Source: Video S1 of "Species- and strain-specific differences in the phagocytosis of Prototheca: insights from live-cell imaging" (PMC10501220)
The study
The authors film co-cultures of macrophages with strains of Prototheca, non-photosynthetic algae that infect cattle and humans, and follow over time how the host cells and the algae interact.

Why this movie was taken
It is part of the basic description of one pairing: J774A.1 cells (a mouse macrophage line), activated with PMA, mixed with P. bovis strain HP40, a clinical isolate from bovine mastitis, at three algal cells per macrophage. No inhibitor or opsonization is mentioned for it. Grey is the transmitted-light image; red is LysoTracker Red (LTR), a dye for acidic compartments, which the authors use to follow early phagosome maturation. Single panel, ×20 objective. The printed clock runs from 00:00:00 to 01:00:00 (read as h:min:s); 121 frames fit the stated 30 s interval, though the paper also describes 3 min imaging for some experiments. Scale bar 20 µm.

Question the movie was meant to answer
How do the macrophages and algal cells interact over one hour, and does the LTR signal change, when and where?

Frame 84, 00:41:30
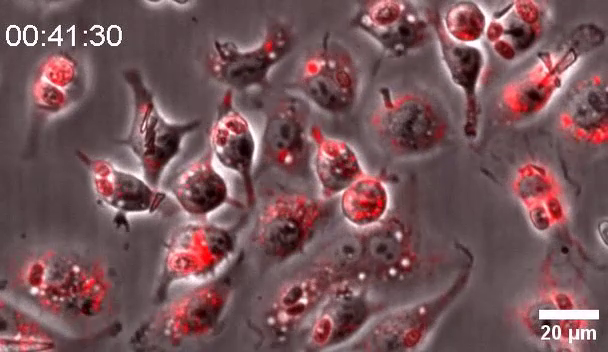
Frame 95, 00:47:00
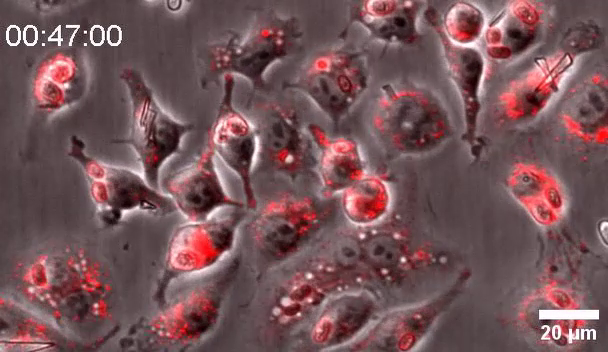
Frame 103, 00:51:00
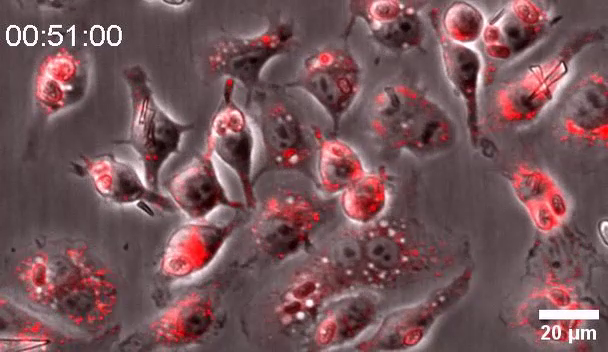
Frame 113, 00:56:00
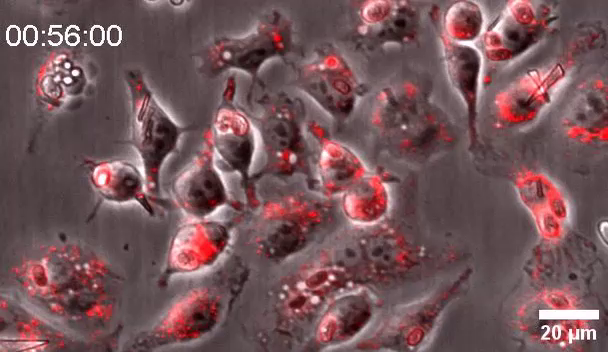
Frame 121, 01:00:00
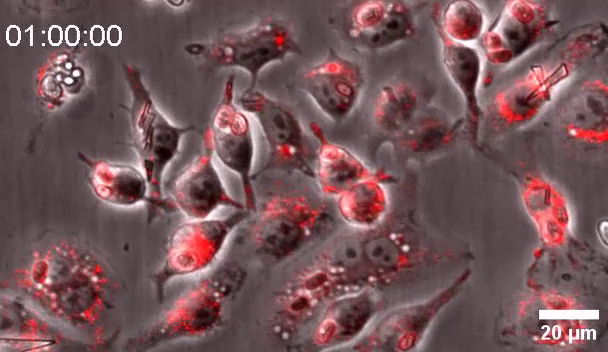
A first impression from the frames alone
A lobed alga opens inside an LTR-positive phagosome within about one frame interval. The rosette-like body stays round and LTR-positive for about 35 min after enclosure. Between 51:30 and 52:00 its outline and LTR disappear, and several separate dark-walled bodies lie in its place; by 54:30 about five small refractile spheres are visible. No other internalised alga visibly changes this way. Prototheca is known to release endospores from sporangia, so this is probably a sporangium engulfed whole and opening in an acidic host compartment. If so, the strain can finish a reproductive step inside a macrophage in less than an hour. Whether the phagosome triggered the opening or it was simply due cannot be told from one cell. Swollen host vacuoles that look like spores remain an alternative.

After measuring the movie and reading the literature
Swallowed algal cluster bursts apart inside macrophages
In two macrophages, from two of six movies, a many-lobed algal cell held in an acidic compartment broke into separate bodies within 30 seconds and that compartment lost its acid dye; in one of the two, dye spread through the host cell and the host collapsed about two minutes later.

First, what is missing: no wall, DNA, phagosome-membrane or host-membrane dye exists for these movies, so the identity of the released bodies, membrane rupture and cause of death cannot be tested. Two events were found, in two of six movies.

Prototheca multiplies by filling a mother cell with daughters and splitting the wall (established knowledge). Here a many-lobed algal cell is swallowed at about 16 minutes by a macrophage already holding one alga, and is clearly LTR-positive from about 19:30. It is one round body at 51:30. At 52:00 it is at least five dark-rimmed bodies over a larger area.

The first reader saw this correctly but missed what follows. Red over the rosette drops from 143 to 52 while the unstained side of the cell doubles from 18 to 36, then fades over two minutes. That fits acid content emptying into the host. The second alga keeps its red until 52:30 and loses it at 53:00. By 53:30-54:00 the macrophage blebs, and the bright spheres stand out. The spheres therefore come with host collapse; they may be daughters or vacuoles. Drift and whole-field brightness exclude a focus or display artefact.

One repeat: in Video S6, another macrophage type and P. bovis strain, an engulfed rosette splits between 35:00 and 35:30. It supports opening followed by loss of that compartment's acid dye (2 of 2). It does not support the rest: the bodies separate while still red and fade over about two minutes, no dye spread into the host was measured, and the host does not collapse, though it is swollen and slowly loses red. So dye spread and host collapse each stand at 1 of 2. Slower separations in Video S3 are not counted. Engulfed round algae that stay closed are also seen, so opening is not the rule; no rate was measured.

The best explanation is an engulfed sporangium opening in its phagosome. Whether the membrane tore is open. Host death might be due to opening, to a crystal this cell had swallowed, or to death already under way. Nothing shows that acid triggers opening or that daughters survive; the paper's counts point to net killing.

The source text read, FIG 1, FIG 3, Fig S1 and the supplement legends report uptake and maturation timing only; Fig S2 was judged by its legend alone. The nearest paper opened infers phagosome escape from fixed electron micrographs. The live event was not found in a limited search. This is a lead, not a mechanism.

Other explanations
1. Host dies first and its phagosomes fail (about 0.25). For: the nuclear side of the cell darkens and the rosette loses its lobes in the minutes before opening; the host does die. Against: the second phagosome keeps its red at frames 105-106.
2. The engulfed needle-like crystal causes the death (about 0.2). For: the cell takes up a rod at about 10-12 min and keeps it; crystals can damage lysosomes (established knowledge). Against: other crystal-bearing macrophages in the field stand at 60 min (not counted); it does not explain the rosette separating; no obvious crystal in the S6 cell.
3. The bodies are host vacuoles (bright spheres about 0.3; dark-rimmed bodies at 52:00 about 0.1). For: neighbours hold similar bright vacuoles, and the spheres appear with collapse. Against: the dark-rimmed bodies appear as the rosette disappears, and one brightens in place.
4. The alga is killed and breaks up (about 0.15). For: colony recovery of HP40 is only about 20%. Against: discrete walled-looking bodies.
5. Dilution or loss of acidity without membrane rupture (about 0.4 overall, favoured by S6). Against in the main movie: the host-wide dye rise.
6. Focus, splice or bleaching (below 0.02).

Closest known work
Nearest opened: PMC13268994 (passages; in vitro Prototheca infection, 2026). Same: by fixed-cell electron microscopy, algae in macrophages lie outside vacuoles, and escape from phagosomes is suggested there and attributed to earlier work (Shahid 2017, Yang 2020; not opened). Differs: fixed samples; the passages read do not tie escape to sporangium opening. What is left as new: the live moment of an engulfed cluster opening with loss of that compartment's acid dye (2 events), and dye spread then host collapse (1 event).
PMC10501220 (source, opened): same movies, event not described.
Listings only, not opened: PMC13462806 (Coccidioides; ruptured but not intact spherules trigger inflammasomes); PMC4363425 (Candida growth, phagosome escape and host lysis); PMC6005278 (sporangia in canine histology). The source's refs 34-39 on phagocytosed sporangia were not opened.

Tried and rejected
Drift, splice, focus and global brightness: rejected. Automated screen: top hit in the main movie is this event, but it missed the S6 event because neighbouring phagosomes stay bright, so it gives no rate; its best S6 hit (frame 85) was a retracting cell; its best S7 hit (0.40, frame 10) was not inspected.
Results against the reading: S6 dye loss is gradual, not one frame; the S6 fixed ROI climbs again to 70-77 at frames 85-100, probably because the neighbouring alga moves into it, untested; S6 cell-summed red rises 196.1 to 209.5 at frame 72 before falling, then drifts down to 116.7, and its upper alga falls to 21.7 by frame 120, while a large swelling sits at the cell edge from about frame 60, so that host may not be healthy even though it does not collapse. Large round engulfed algae that stay closed to the end are seen in S6 and S7, not counted. No free rosette opening was timed; a free tetrad in S3 drifts in joined and stays joined. Lobe counts before against bodies after: not reliable. Five literature searches only, titles and abstracts of open papers.

